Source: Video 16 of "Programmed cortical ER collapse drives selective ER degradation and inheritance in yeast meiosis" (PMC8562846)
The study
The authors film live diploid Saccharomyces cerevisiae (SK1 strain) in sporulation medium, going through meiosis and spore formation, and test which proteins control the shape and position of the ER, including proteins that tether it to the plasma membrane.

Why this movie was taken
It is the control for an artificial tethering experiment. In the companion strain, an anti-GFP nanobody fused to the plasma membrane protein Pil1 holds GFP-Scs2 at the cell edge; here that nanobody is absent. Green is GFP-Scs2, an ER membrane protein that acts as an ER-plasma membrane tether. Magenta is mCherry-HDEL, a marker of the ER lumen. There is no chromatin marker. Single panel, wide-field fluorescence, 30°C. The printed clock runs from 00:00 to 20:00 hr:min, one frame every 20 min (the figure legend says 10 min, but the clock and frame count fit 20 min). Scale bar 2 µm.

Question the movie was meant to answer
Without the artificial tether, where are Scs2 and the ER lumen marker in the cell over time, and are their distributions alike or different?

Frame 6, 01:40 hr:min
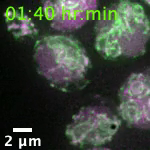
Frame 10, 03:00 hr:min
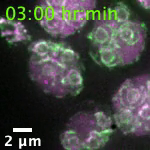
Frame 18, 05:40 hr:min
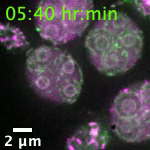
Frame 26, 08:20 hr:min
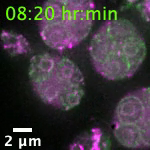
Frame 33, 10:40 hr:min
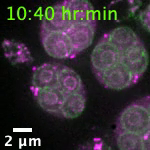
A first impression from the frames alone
ER left outside the spores loses Scs2 signal in place, nearly all at once within a cell, while ER inside spores is spared. Frames: one edge spot in the upper cell is Scs2-rich up to about 06:00, carries both markers at 06:40 and is HDEL-only by 07:20 in about the same place. In the four-nucleus cell the edge patches swap in one 20-min step (08:20-08:40), when the haze compartment also loses its border. Spore envelopes and shells keep Scs2. Timing differs between neighbouring cells (about 05:20 to 08:40), so it is set within each cell and is not an illumination change. Established: GFP is dimmed by acid more than mCherry, and mother vacuoles break open late in sporulation. Inference: the swap reports acid reaching uninherited ER, and its sparing shows when spores are sealed.

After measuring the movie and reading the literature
Leftover ER loses outer tag, keeps inner marker
In sporulating yeast, ER scraps left at the mother-cell edge lose a green tag on their outer face while a red marker from their interior stays as bright dots; in the one companion cell where it was measured, the green became a diffuse glow rather than going dark, which argues against acid dimming.

As yeast spores mature, ER that was not packaged remains as patches at the mother-cell edge. The first reader saw patches turn from green (Scs2, a membrane protein) to magenta (HDEL, in the lumen) almost at once within a cell, and proposed acid dimming of GFP.

No test here marks the vacuole, pH or protease activity in these strains, so cause is inferred throughout.

The colour switch is measured in 3 of 4 cells. The tracked spot in the upper cell loses green contrast from 87 to 25 in one frame (06:40-07:00) as red rises from about 45 to 85. The right cell takes two frames. In the four-nucleus cell the sudden event at 08:20-08:40 is mainly a rise in red; its green had been fading for several frames and hardly changes at the red sites (25.8 to 21.7). Green falls clearly at 4 of 7 red spots in each of these two cells. "Nearly all at once" is therefore too strong. Red dots do lie on earlier green more than chance, neighbours switch at different times, and spore rims keep green. The haze border could not be measured.

Video 17 speaks against acid. In the one cell measured, edge green vanishes between 09:20 and 09:40 while total green is 225 then 219 and interior green rises from 57 to 80, filling the space around dark spores. HDEL dots remain at 8 of 8 former patches. Limits: an unexplained earlier drop in green, later slow loss of green faster than red, unchecked clipping, and a nanobody that might itself release the tag. Video 18 does not show the swap by measurement; its HDEL dots were already poor in green. Video 11 agrees by eye. Video 2, with green HDEL, shows late bright green dots in one cell, without a lysis marker.

The best account is that proteases from the ruptured vacuole cut exposed tags while lumenal reporter stays protected in ER remnants. Cutting cannot be told from extraction, and stable mCherry may help red persist.

The source paper already reports that Ist2 and Tcb3 on retained ER disappear at vacuole lysis in 100 cells, proposing proteases; King et al. show the same for excluded nuclear material. Figure 4, the figure for this movie, stops too early to show it. What I did not find, in keyword reading and few searches, is lumen marker outlasting the membrane tag. The event is known; that remnant is a modest, untested addition.

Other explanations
(a) Acid quenching of GFP (first reader), about 13%. For: GFP is more acid-sensitive than mCherry (established); slow green decline after the V17 switch. Against: interior green rises at the V17 switch (1 cell). Never tested with a pH reporter, so a partial contribution stays open, especially in V16.
(b) Scs2 sorted away from patches while HDEL concentrates, about 10%. For: red rises at the switch, and in the four-nucleus cell green at the sites hardly changes. Against: the V17 tag becomes diffuse and joins no other membrane; Ist2 is also lost at the edge (by eye).
(c) New HDEL-only dots forming beside unrelated green patches, about 12%. For: some V16 red spots had little green beforehand; 2 of 7 gained green; V18 has HDEL-only dots before its green loss. Against: positions match above chance in 3 of 3 cells tested (two V16, one V17).
(d) Imaging artefact, under 3%: asynchronous neighbours and flat totals argue against; chroma blocks do corrupt green under saturated red spots.
(e) V17 only: release from the nanobody by Pil1 or eisosome loss. Intact GFP-Scs2 should return to ER membranes, but the signal is diffuse. Not independently tested.

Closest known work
Nearest, opened: PMC8562846 (the source). Same: sudden loss of membrane tags on retained ER at vacuole lysis, spores spared, proteases proposed. Differs: the tags followed through lysis in the passages read are cytosol-facing and the ER is called degraded; no lumen marker is followed through lysis. Also opened by keyword, PMC6711709 (King 2019): excluded nuclear pores and aggregates vanish at vacuole lysis and free GFP accumulates on blots because GFP resists vacuolar proteases; no ER lumen remnant. It cites Eastwood 2012 and Eastwood & Meneghini 2015, which I did not open. PMC13720134 opened, no match for lysis or HDEL. PMC9754704 and PMC7529410 seen only as search listings. Left as new: HDEL-marked dots that persist after the membrane tag is lost, and diffuse GFP release seen live in one V17 cell.

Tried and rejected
Acid quenching as main cause: disfavoured by the V17 interior rise, one cell. Illumination or bleaching step: rejected by asynchronous cells. Haze-border loss as a lysis readout in V16: too noisy. V18 as a repeat of the swap: not supported by its measurements. First V2 contrast measure was spoiled by scale-bar text, redone without it. Literature search for surviving ER lumen after lysis found nothing, in few searches.

